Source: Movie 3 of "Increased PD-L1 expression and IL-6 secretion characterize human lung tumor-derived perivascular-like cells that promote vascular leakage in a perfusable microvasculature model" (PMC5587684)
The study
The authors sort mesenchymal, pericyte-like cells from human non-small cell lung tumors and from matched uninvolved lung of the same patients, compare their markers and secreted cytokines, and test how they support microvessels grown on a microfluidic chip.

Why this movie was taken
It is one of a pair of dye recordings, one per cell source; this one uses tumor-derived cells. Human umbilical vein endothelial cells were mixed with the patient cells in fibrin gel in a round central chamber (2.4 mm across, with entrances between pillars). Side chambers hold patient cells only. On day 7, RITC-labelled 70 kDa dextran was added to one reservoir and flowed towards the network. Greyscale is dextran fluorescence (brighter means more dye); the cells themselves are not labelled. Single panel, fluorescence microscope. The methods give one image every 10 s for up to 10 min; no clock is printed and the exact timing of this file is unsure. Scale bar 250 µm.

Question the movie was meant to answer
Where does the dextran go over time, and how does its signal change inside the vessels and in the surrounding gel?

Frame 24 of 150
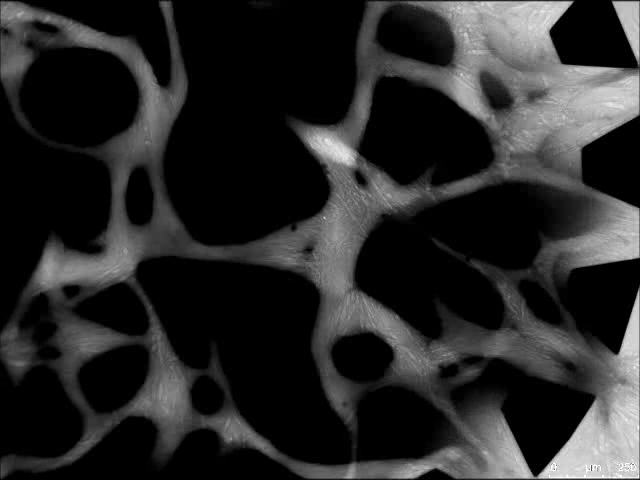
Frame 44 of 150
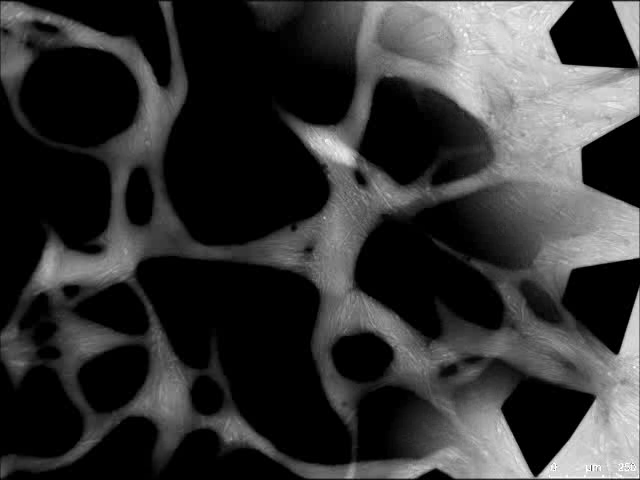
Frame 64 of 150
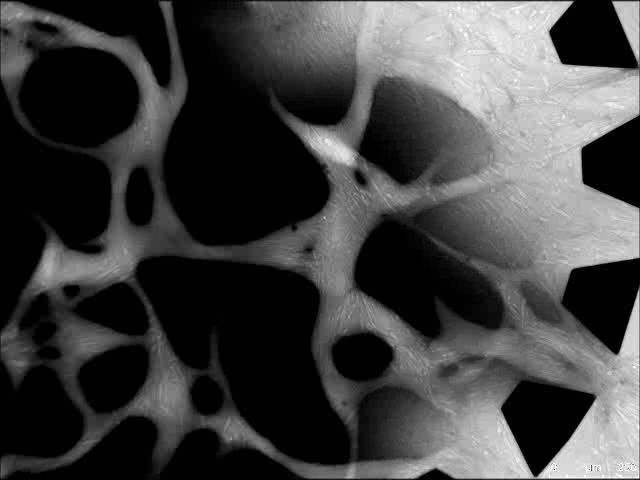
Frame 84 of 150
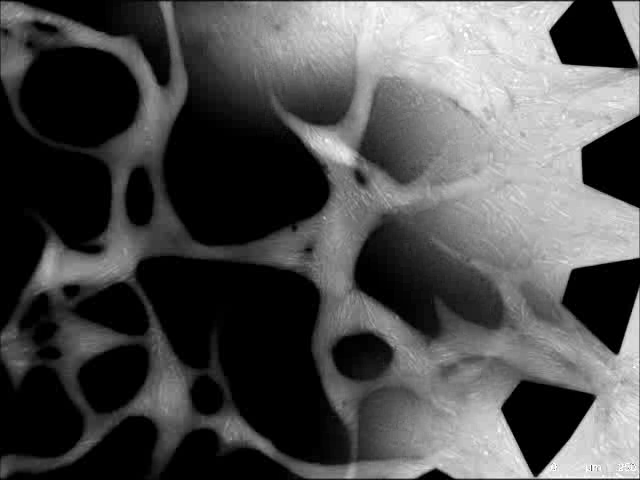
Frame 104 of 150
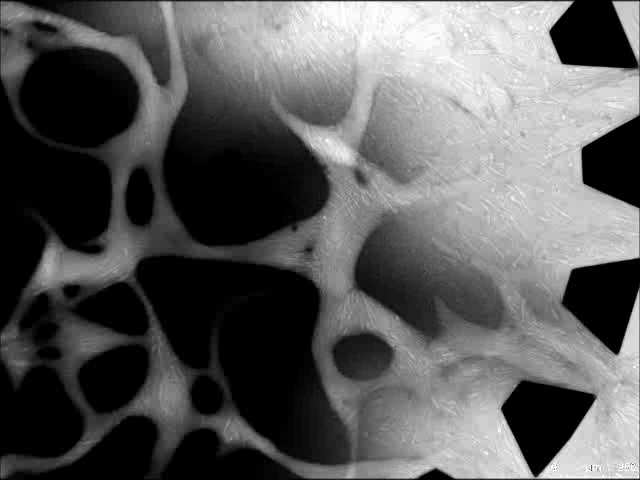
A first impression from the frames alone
Tiny gel pockets ringed by full lumens stay black for nearly the whole recording. Seen: these pockets are enclosed by dextran-filled vessels from about frame 12. The lower round one stays black to frame 149, and the slit-like one greys only faintly at one end very late. Established: a small pocket has much wall per gel volume, so even modest wall leakage should fill it sooner than a large pocket. Inference: they are the best internal leak sensors here and suggest low distal permeability, despite the heavily loaded inlet side.

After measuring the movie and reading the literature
Black gel pockets are partly a display effect
Two small gel islands ringed by dye-filled vessels look black for nearly the whole movie, but the movie hides faint signal and the paper's own still of this network shows both islands grey, so their blackness cannot be used to say that the distant vessels are tight.

What could not be tested comes first: whether the distal vessels are tight. That needs raw images over time. The movie clips faint signal to zero, and my attempt to recover the hidden offset from this movie failed.

Dye enters from the right and fills lumens across the field by about frame 12. The gel between them brightens later, as a broad front from the inlet side. The finding concerns two small gel islands far from the inlet, each ringed by vessels.

As displayed, the observation mostly holds. The round island reads 0.2-0.4 grey until frame 144 and 1.0 at the end, beside vessels at 54-60. The slit stays near zero until about frame 124, then brightens from its upper end to a mean of 7.4. Nine of 13 closed islands cross 3 grey by the end; the four that do not are all distal and include larger ones, so small size does not mark them.

The step from black to tight is not supported. Black is a cut-off: 55% of pixels are exactly zero at frame 11. Figure 5D shows this network at 10 minutes with a gentler black level, and there both islands (2 of 2) are grey. Whether that grey is leak, glow from vessels or dye arriving through gel is untested. Ringed islands also seem not to be sealed gauges: arrival follows position far better than distance to a wall, and an island nearly eight times the slit's area fills 32 frames sooner. Graded wall leak could still contribute.

Several results go against my reading. In Figure 5D two larger distal islands remain nearly black, as low leak would predict unless the still is clipped too. My estimate that the two islands allow 1.3-2.0e-6 cm/s borrows a median offset of 27 grey from 16 islands in the normal-cell movie; early slopes there give 9-34. With an offset of 10 the round island's limit would be 7e-7 cm/s and with none 7e-8, which would be tight for tumour chips. Smaller islands also ended brighter than larger neighbours in 21 of 29 overlapping pairs in the normal movie, partly favouring the sensor idea, although overall brightness follows position and not wall-to-area ratio.

A closely related chip gave 1.5e-6 cm/s with no obvious leakage over one minute, so dark gel alone is ordinary. The paper averages segments and does not map leak against distance; Figure S9 has no dextran. A distal drop in leak remains possible in this one chip, but this movie cannot show it.

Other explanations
1) Distal vessels really are less leaky (about 25%; can coexist with the display effect). FOR: 4 of 13 S3 pockets stay black, all distal; two larger ones are nearly black even in Fig 5D; low-offset bounds. AGAINST: the two named pockets are grey there (2 of 2); offset unknown; no near-inlet wall permeability free of the front was measured for comparison.
2) Solid or cell-filled pockets (about 3%). The stadium-shaped object, exactly 0 throughout and in both Fig 5D stills, shows what a solid looks like (probably a post; inferred). The slit fills and both pockets are grey in Fig 5D.
3) Small pockets are isolated, sensitive leak sensors (about 20%). FOR: 2 of 2 named pockets are paler in Fig 5D than larger distal pockets nearby, though the larger ones at the left are also farther from the front; in S2 the smaller of neighbouring unequal pockets ended brighter in 8 of 11 pairs (80 px) and 21 of 29 (120 px; overlapping pairs). AGAINST: final signal follows x position (Spearman 0.67 in S3, 0.63 in S2), not wall/area (-0.18, 0.13); ringed S3 pockets fill as directional ramps.
4) All hidden grey is glow from vessels: not excluded; the slit's late 7-grey rise comes with a ring rise of about 7 grey from frame 131.

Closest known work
Nearest: PMC6208892 (opened, passages), a closely related chip, same dye and 10 s interval; untreated permeability 1.5e-6 cm/s with no obvious leakage into fibrin over the image pair 1 min apart. Same: a dark gel can accompany 1.5e-6 cm/s. Differs: nintedanib, 1 min view, no ringed pockets.
PMC5587684 (source, opened): same network; segment permeability only.
PMC12821219 (opened, passages): models flow through vessels and gel including transmural leak; computational, no gel pockets as sensors.
Searches gave no title or opening on ringed gel pockets as leak gauges. Left as new: only the untested proposal to use them on raw images.

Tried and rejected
Recovering S3's own offset by fitting clipped fronts: failed, not identifiable. Rim-versus-core brightness and wall distance as wall-leak tests: weak, since at about 1e-6 cm/s diffusion should flatten a small pocket (inference), so their null does not exclude leak. Wall/area as predictor of final signal: no relation in either movie. Permeability read directly from black level: rejected because of clipping. Scripted Fig 5D pixel values: file not reachable, so by eye only. Drift and repeated frames as the cause: rejected.

